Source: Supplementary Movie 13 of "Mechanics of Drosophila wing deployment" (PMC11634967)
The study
The authors ask how the folded wings of a newly emerged adult Drosophila melanogaster become flat blades, combining live imaging, internal pressure recordings, mechanical tests on wings and a physical model of a pressurised structure.

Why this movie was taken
It follows the wings of one wild-type fly in which deployment is interrupted part-way. How and when the interruption is made is not stated in the text available. In the general protocol, a fly is collected just after eclosion, briefly anaesthetised with CO2, and a thin fibre (120 µm diameter) is glued to the dorsal thorax so that the wings are free to move. This is label-free bright-field imaging in greyscale, so there is no fluorescent marker. Single panel, seen from above (dorsal view), head to the left, one wing on each side of the body; the glued fibre crosses the front of the thorax. The file opens with a title card. Timer at top left in mm:ss; the last frame reads 07:40. Scale bar 1 mm.

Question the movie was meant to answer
What happens to the shape and size of the wings when deployment is interrupted?

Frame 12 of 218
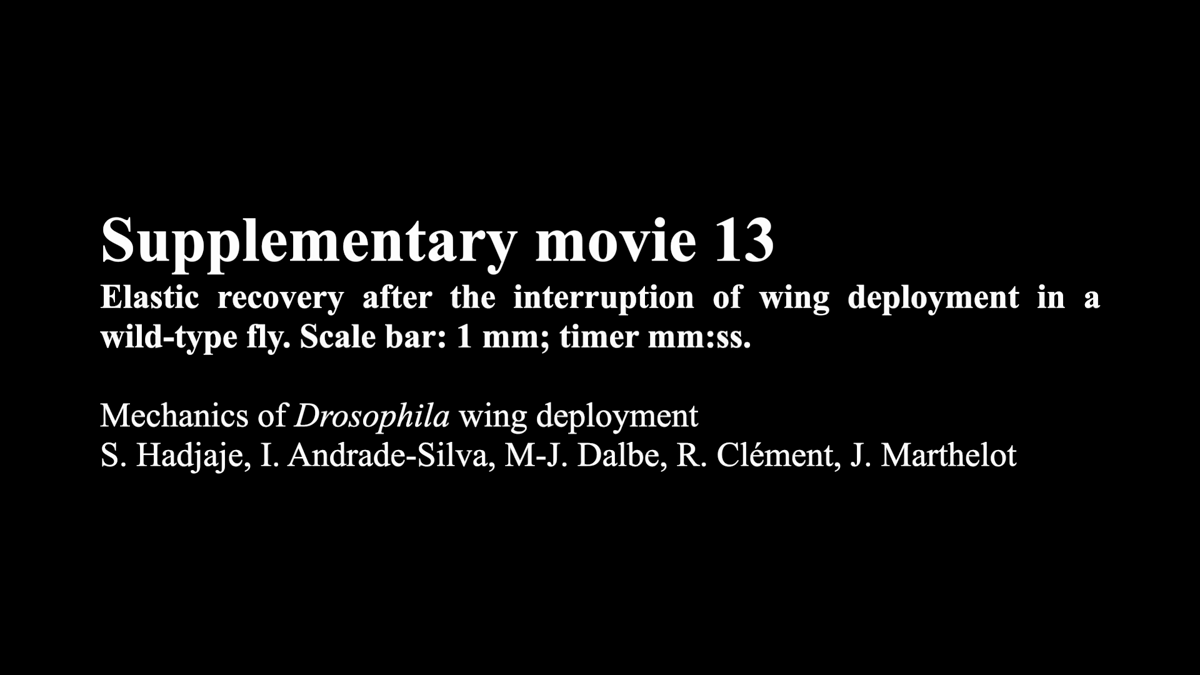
The system is the wing of a newly emerged fly, a soft, folded and collapsed sac waiting to be inflated into a flat blade. Each wing has a dorsal and a ventral sheet of epithelium, each covered by the thin, still untanned cuticle it secreted in the pupa. From other work, the fly deploys its wings by swallowing air and contracting its abdomen, which pumps haemolymph into the wings (PMC7029472). Bursicon signalling coordinates this behaviour with the later steps, in which the cuticle tans, the epithelial cells leave and die, and the two cuticle sheets bond into a stiff blade (PMC2925898).

Interrupting deployment asks what holds the expanded shape before that hardening. If the tissue stores the stretch elastically, the wing should shrink when its load drops; if it has flowed or set, it should keep its size. According to this study, large folds open with almost no force and the finely wrinkled cuticle can flatten without stretching, so an elastic pull would have to come mainly from tissue stretched after the folds have opened. Refolding and true shrinkage of the surface would both reduce the outline seen from above, so they need separating.

No fly is visible yet: this frame is the title card, and its words "elastic recovery" give the authors' interpretation, not evidence. The starting state of the wings therefore remains unknown.

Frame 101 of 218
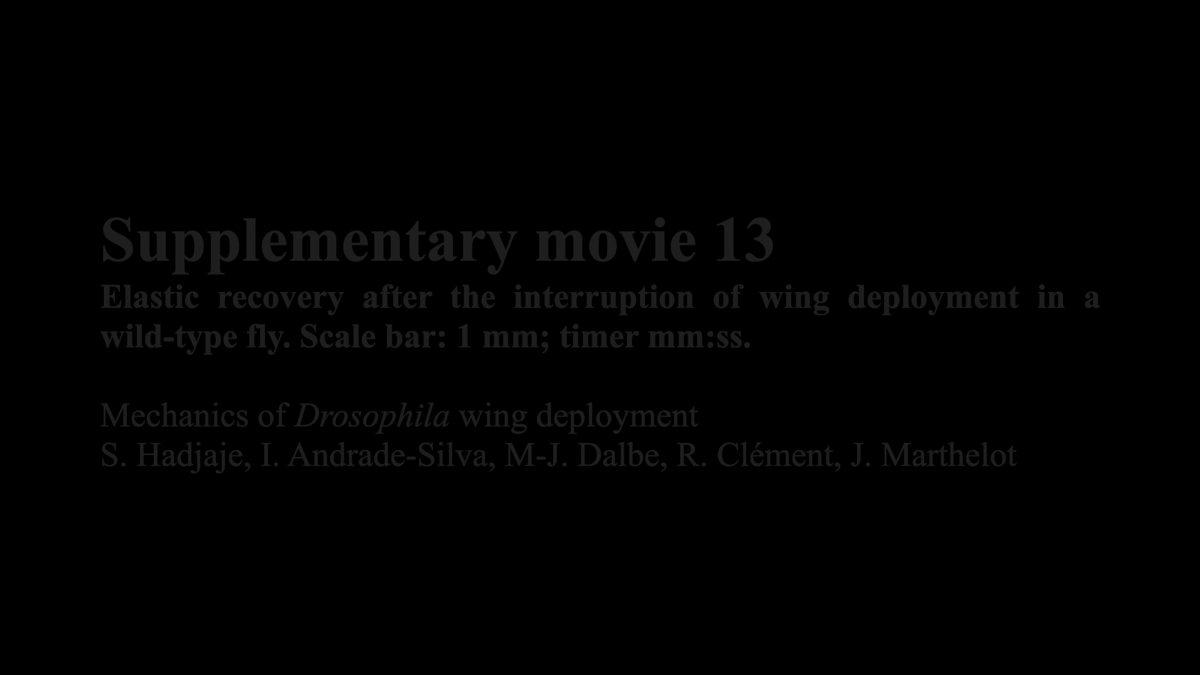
The wings cannot be judged yet: the title card is only fading out and no fly has appeared, so this interval says nothing about whether the tissue is inflating, holding its size or recoiling. The card's fade is an edit, not a biological change, and no time on the fly's clock can be read from it.

The fly's first view will matter as the starting reference, but any later loss of length or width has to be measured against the size the wing reaches under load.

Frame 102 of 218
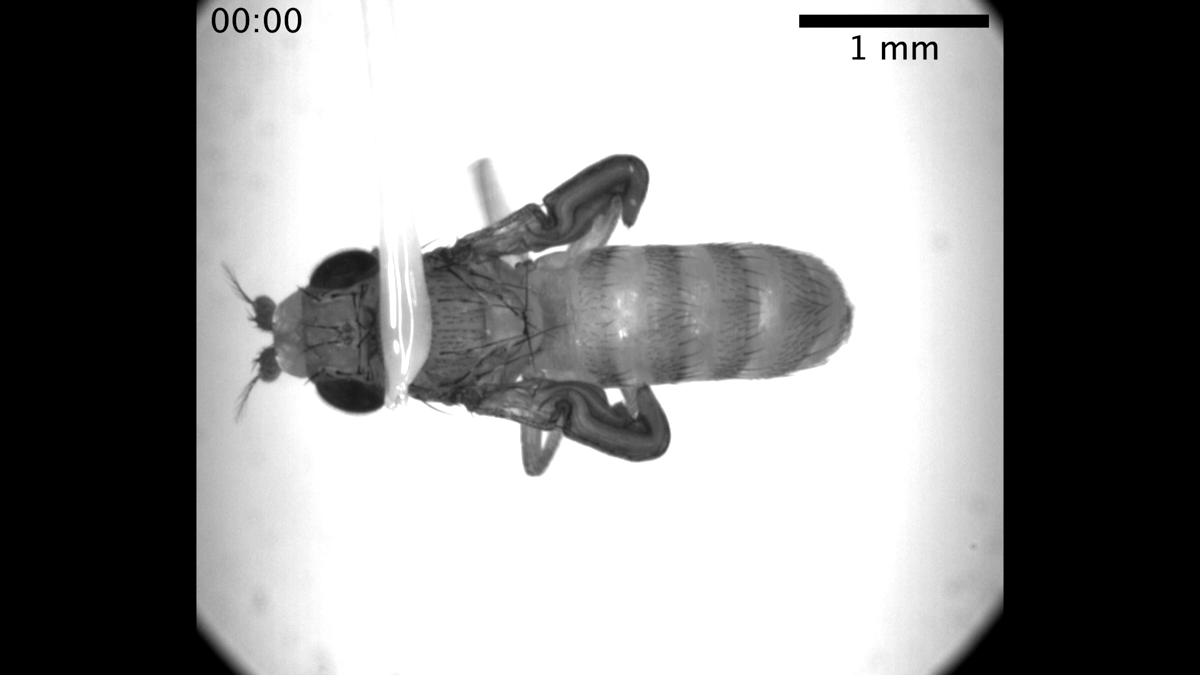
The fly begins with its wings still packed: at 00:00 each is a narrow, thick strap about 0.25 mm wide, kinked in an S beyond the hinge and hooked back at the tip, reaching only a little over 1 mm from the thorax. From other work, an adult blade is roughly twice that long. The straps are dark probably because light crosses several layers of folded, corrugated cuticle and epithelium, while the paler part near the hinge is probably less densely layered. The pale, soft-looking abdomen between its bristled bands fits a fly whose cuticle has not finished tanning.

Both wings share the same folds, pointing to packing laid down in the pupa rather than damage. A pale, soft swelling at the front of the head is probably the ptilinum, a pouch that haemolymph inflates. In this study's pressure recordings, pressure climbs for many minutes before the wings open, so pressure could already be rising here; one still image cannot show it. This is the starting reference, and any recoil must be measured from the later peak size.

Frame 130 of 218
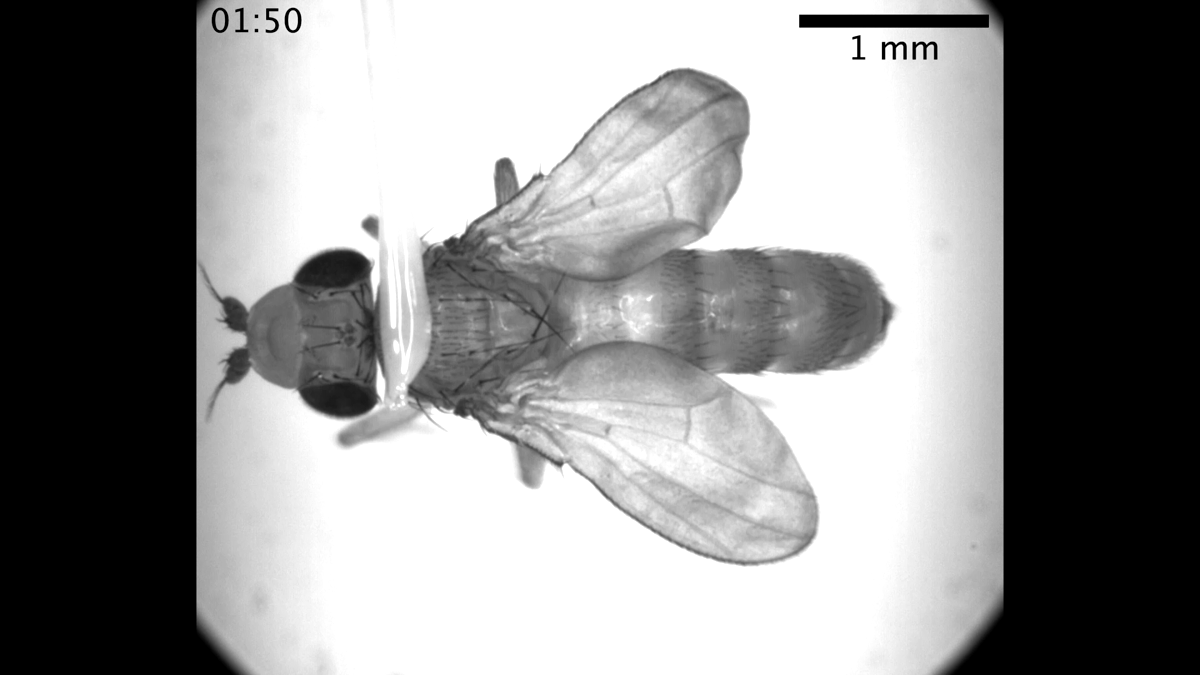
The fly is probably raising its haemolymph pressure, and both wings open from folded straps into broad blades. The abdomen acts first, stretching from about 1.6 to 1.8 mm by 00:40, while the ptilinum at the front of the head begins to swell; the wing folds hardly move before 00:30. The straps swell and the posterior lobe emerges beside the abdomen by 01:00.

Opening is not one-way. At 01:10 both wings partly fold back as the abdomen shortens and widens and the head draws back; by 01:20 all of this has reversed and both blades spring open, gaining most of their area in about 10 seconds. A smaller setback comes at 01:40, when the blades lose some reach, the right wing's distal margin bends inward and the ptilinum shrinks. Wings, head and abdomen change together, which suggests brief dips in shared body pressure and a wing that can still give back its expansion, though body movement contributes.

The blades turn pale and reveal veins and crossveins as folded layers separate and probably also stretch; the outline cannot tell these apart. By 01:50 the ptilinum and the left wing have recovered, the left reaching about 2.0 mm and the right about 1.7 mm. The right wing's margin remains bent, so it is probably still partly folded or tilted.

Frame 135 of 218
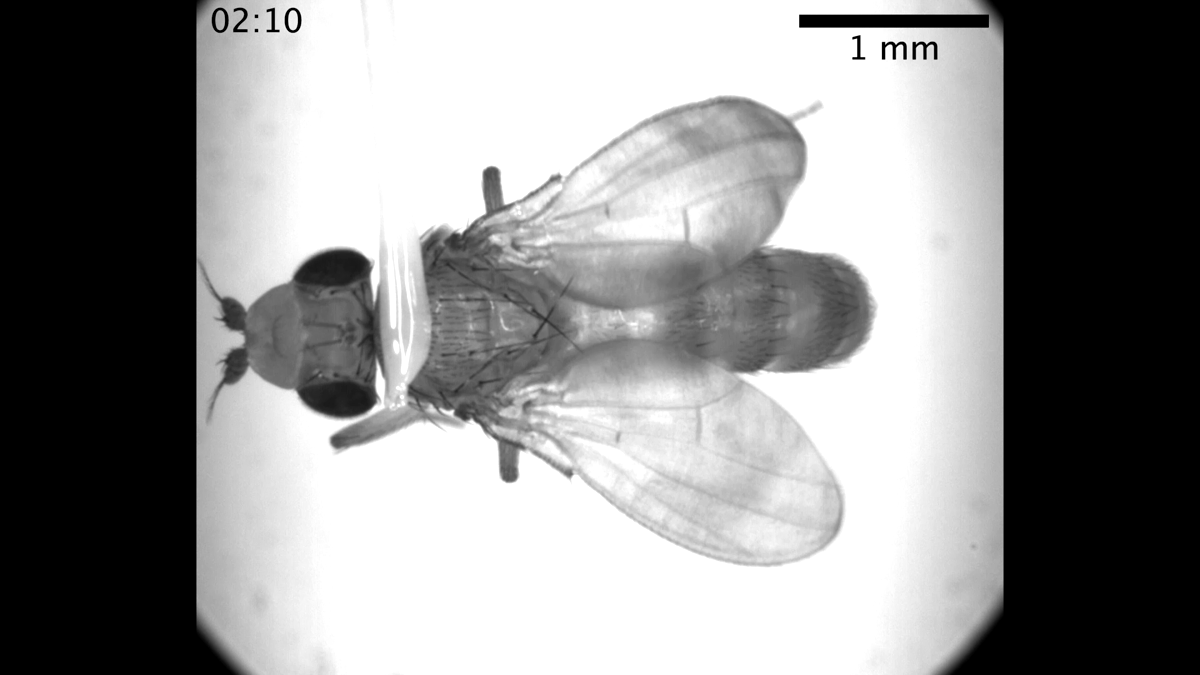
Both wings are still being driven open, with no sign yet of interruption. The right wing, which lagged, gains most: its posterior lobe opens further by 02:00, and by 02:10 the bent distal margin has rounded out, leaving only a faint crease and a shallow notch behind its tip, while its reach rises from about 1.7 to 1.9 mm. This argues that the remaining bend at 01:50 was mainly unfinished unfolding or tilt rather than recoil. The left wing lengthens only slightly, from about 2.0 to 2.1 mm.

The abdomen shortens by about 0.1 mm and its dark tip disappears, so it is probably contracting or curling under. Contraction would help keep haemolymph pressure high, and the ptilinum stays fully swollen. The clearer blades suggest that their two sheets are becoming thinner and smoother as small folds open, although slight defocus may contribute. The right wing also swings backward and the legs shift, so hinge rotation may account for some of the apparent growth.

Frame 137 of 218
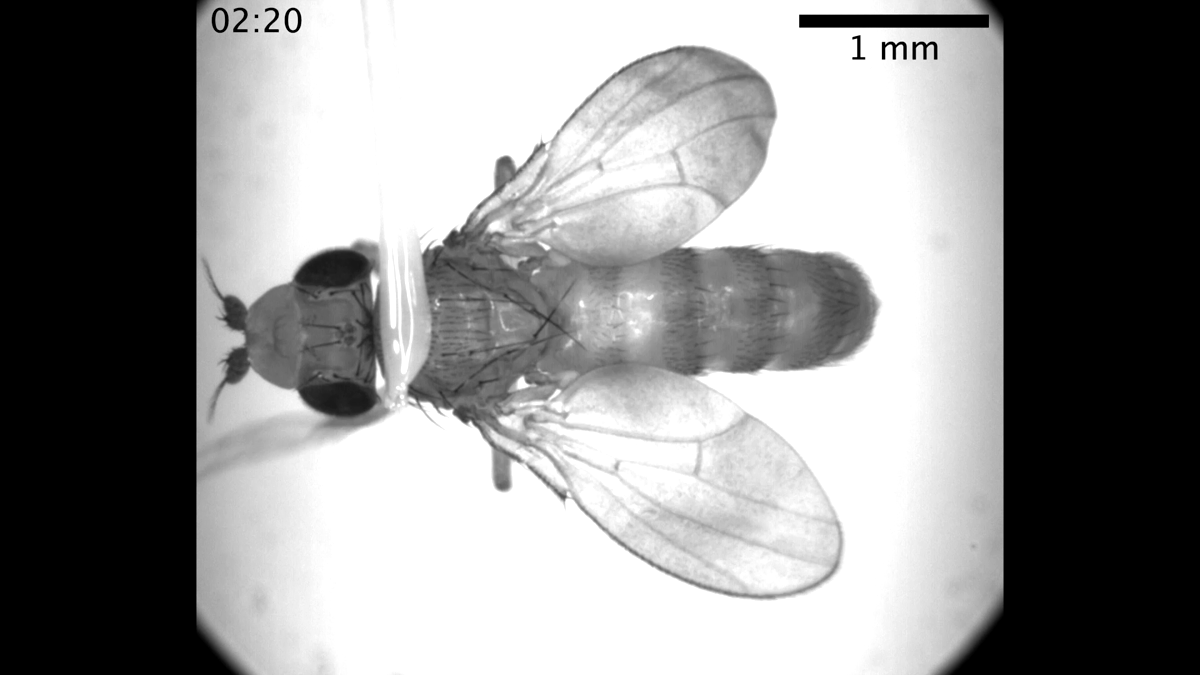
Both wings swing outward and forward at their hinges, baring the front of the abdomen and the halteres, while the blades hardly change size. The left wing reaches about 2.1 to 2.2 mm and the right about 1.8 to 1.9 mm; differences this small could come from tilt. Expansion has therefore nearly paused, and no recoil is established. The symmetry suggests that muscles or sclerites at the hinge reset the resting angle, though handling or anaesthesia as the interruption cannot be excluded. The ptilinum is as swollen as before and the abdomen keeps its width, so there is no visible sign that body pressure has collapsed.

The right wing's posterior distal margin is still notched beside a dark crease, so this fold was only partly opened. The blades also look grainier, perhaps from fine corrugations in the cuticle or epithelium, although focus and the new angle could reveal the same texture.

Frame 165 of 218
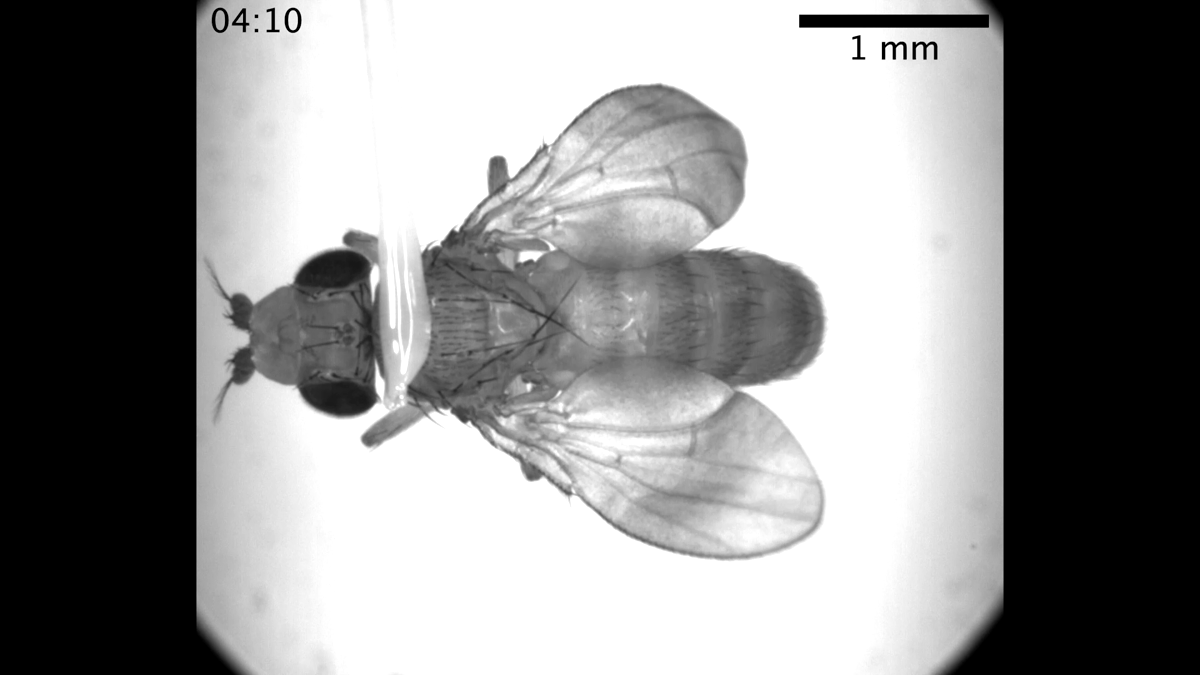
Both wings pass their greatest projected spread and then lose part of it, the first lasting reversal in this movie. They swing out further at 02:30, the left reaching about 2.2 mm and the right about 1.8 mm. Within the next 10 seconds both lose about 0.15 mm as they rotate back against the body; after that they shrink only slowly, to about 2.0 and 1.6 mm by 04:10.

Pressure is probably easing by the end, but it has not plainly collapsed. In this study's recordings, the pressure drop after deployment coincides with rapid deflation of the ptilinum and a shorter, relaxed abdomen. Here the abdomen shortens by nearly 0.3 mm and broadens slightly, mostly after the wings' quick loss, yet the ptilinum is still at its fullest at 02:50 and only slightly smaller at 04:10. The quick loss is therefore probably due largely to hinge rotation, tilt or downward curling. The means of interruption is unseen.

The blades stay open with the same vein pattern. The stretch from hinge to anterior crossvein keeps its length within a few percent, the stretch between the two crossveins shortens by about 15%, and most of the loss lies farther out. Uniform recoil would shorten the base too, so curling of the distal blade, or recoil confined to it, fits better. A dark band now crosses the left blade and the right wing's distal crease persists.

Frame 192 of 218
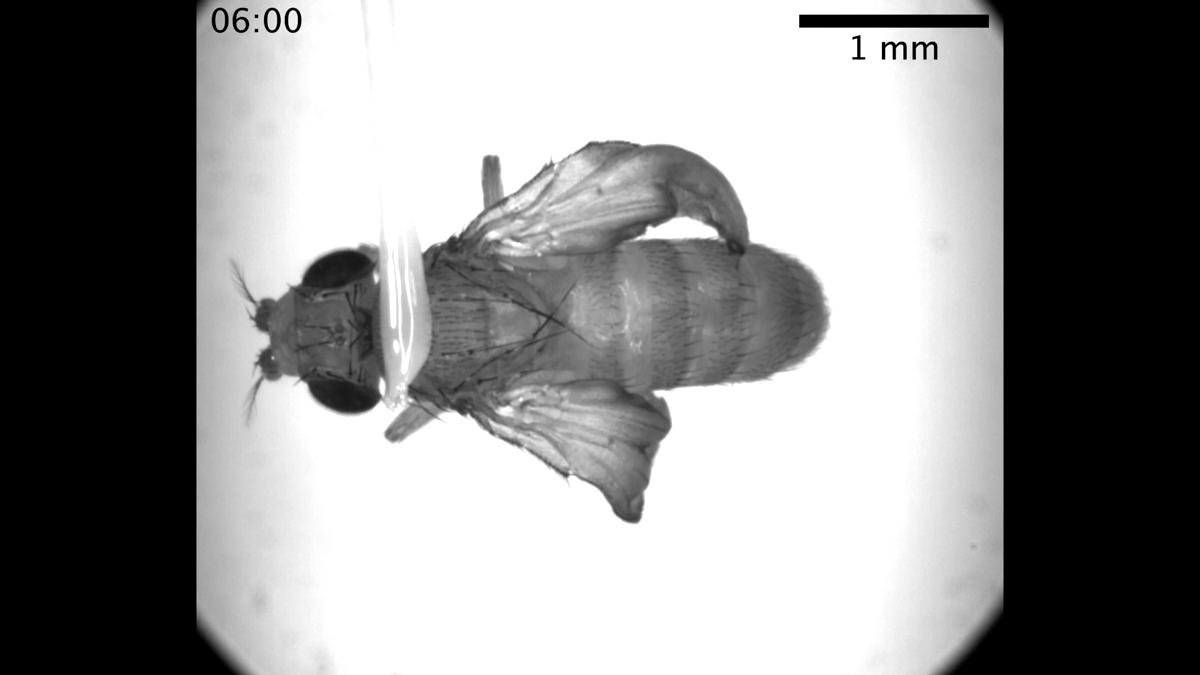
Both wings are now collapsing as body pressure appears to fall in earnest. The ptilinum deflates from about 0.28 to 0.20 mm in projection between 04:10 and 05:00 and then stops changing; this loss starts just before the blades crumple. The blade has no muscles of its own, so stored strain and bending in its still-soft walls can collapse it once pressure no longer supports it. The abdomen stays short and is only slightly broader than at 04:10. Pressure was not measured here, and head movement could add to the change.

The right wing crumples first, mostly between 04:50 and 05:10. The left creases across its distal blade, then folds inward until only about 1.2 mm projects, against 2.0 mm. This lag suggests that each wing buckles locally. Yet between 05:40 and 05:50 both change abruptly together: the left folds up while the right wing's hidden distal part swings out as a narrow, curled strap reaching nearly its former extent. A shared jolt from hinge or leg movement may have triggered this.

Much of the right wing's lost outline was therefore hidden by folding. The stretch from hinge to anterior crossvein is still within about 10% of its open length in both wings, so refolding of the outer blade dominates; contraction there cannot be measured. Neither blade shows that its expanded shape had been locked in.

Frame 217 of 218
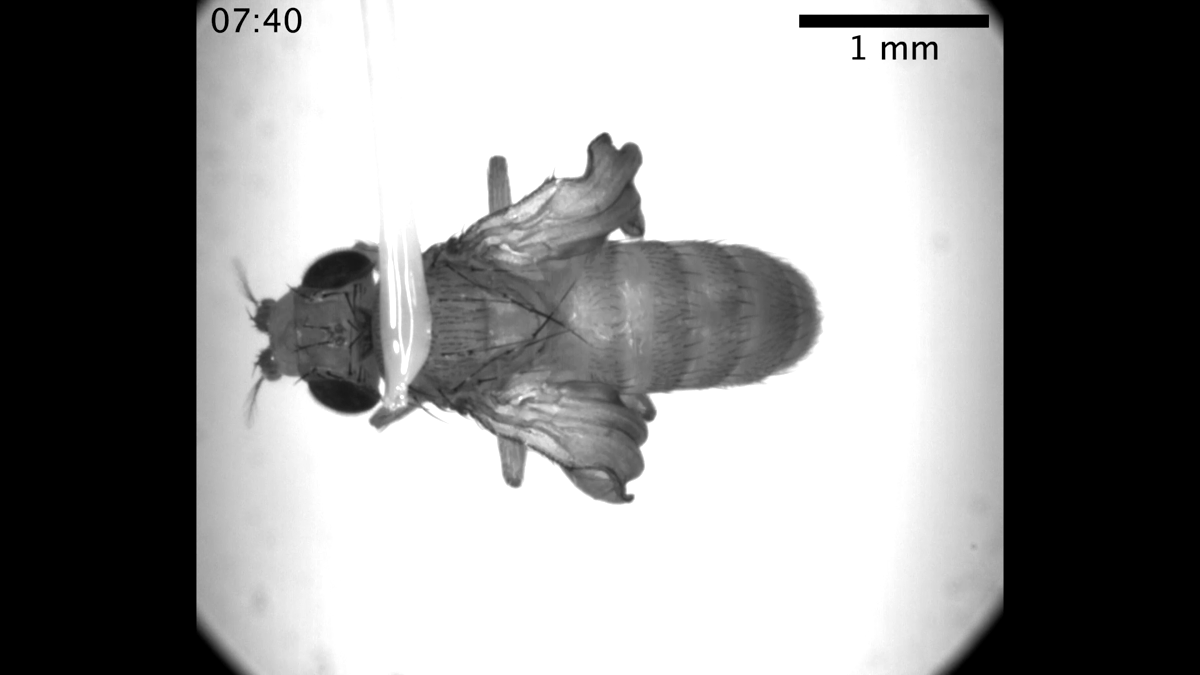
Both wings keep collapsing in steps as their still-soft blades buckle, probably because haemolymph pressure is now too low to hold stored elastic strain and bending at bay. Between 06:10 and 06:30 the right wing kinks sharply across its distal third and the left pleats lengthwise between its stiffer veins. Both then change little until the right wing's distal strap crumples and tucks after 07:20.

The right wing's projected reach falls from about 1.5 to 1.0 mm and the left's from about 1.2 to 1.0 mm, back to about their packed reach. Yet both stay broader and lobed rather than regaining the original S-shaped straps, so collapse does not simply reverse deployment.

The ptilinum and abdomen hardly change, so no new pressure drop is evident and the late steps are probably delayed buckling at already low pressure. The legs move, which argues against deep anaesthesia now, and a leg beside the left wing at 06:30 could have nudged it. The expanded shape was clearly not locked in; how much surface shrank beneath the folds remains unresolved.

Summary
A newly emerged fly's wing is a soft, folded sac of two epithelial sheets under untanned cuticle. From other work, swallowed air and abdominal contraction raise haemolymph pressure to expand it; later tanning and bonding of the sheets fix its shape. This fly starts with packed, S-shaped wings about 1.1 mm in reach (00:00). The abdomen stretches and the ptilinum at the front of the head swells, and the wings begin to open by 01:00. They partly fold back at 01:10, then spring open within about 10 seconds, with a smaller setback at 01:40. The left peaks at about 2.2 mm (02:30) and the right at about 1.9 mm (02:10). At 02:40 both lose some reach as they rotate back; the abdomen then shortens while the ptilinum stays swollen. The ptilinum deflates between 04:10 and 05:00, and the wings crumple, the right before the left. By 07:40 both are pleated, crumpled lobes about 1.0 mm in reach. Pressure loss probably let stored elastic strain and bending collapse the unhardened blades.

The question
After peak opening, the wings first shorten modestly while staying open, the left from about 2.2 to 2.0 mm and the right from about 1.8 to 1.6 mm (02:20 to 04:10; frame 165), much of it in one step that could be rotation or curling. They then buckle and crumple to about half their peak reach (04:20 to 07:40; frames 192 and 217, against 135 and 137). The movie clearly shows that the expanded shape was not locked in. In another fly of this study, whose pressure stayed near 3 kPa, the opened blades remained flat for the last few minutes of the recording. The size question is answered only partly: the base of each blade, from hinge to anterior crossvein, keeps at least about 90% of its length to 06:00, and most lost outline is folded or curled distal blade, where shrinkage cannot be measured. Elastic recovery, the title's interpretation, is compatible with this but not isolated from buckling. Neither the interruption nor the pressure is directly visible.

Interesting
1. The ptilinum swells as the wings open, shrinks during the brief setback at 01:40 and deflates as the final collapse begins. It could serve as a visible gauge of body pressure, and the two setbacks hint that early expansion is reversible. Confidence is moderate, since head movement could mimic it; record haemolymph pressure alongside side-view imaging.

2. The right wing opens later, keeps a distal crease and crumples first. An unfinished fold may act as a weak hinge, so buckling is local even though both wings share one haemolymph supply. Confidence is low from one fly, and leg contact could contribute; compare creased and smooth wings in many flies, with legs restrained.

3. The wings pleat between veins and do not regain their S-shaped folds. Veins may guide collapse while part of the pupal fold memory has been erased by irreversible stretch. Confidence is moderate for the different shape, low for the cause; track surface marks in 3D, interrupt at different stages, reinflate the wings, and compare vein-pattern mutants.

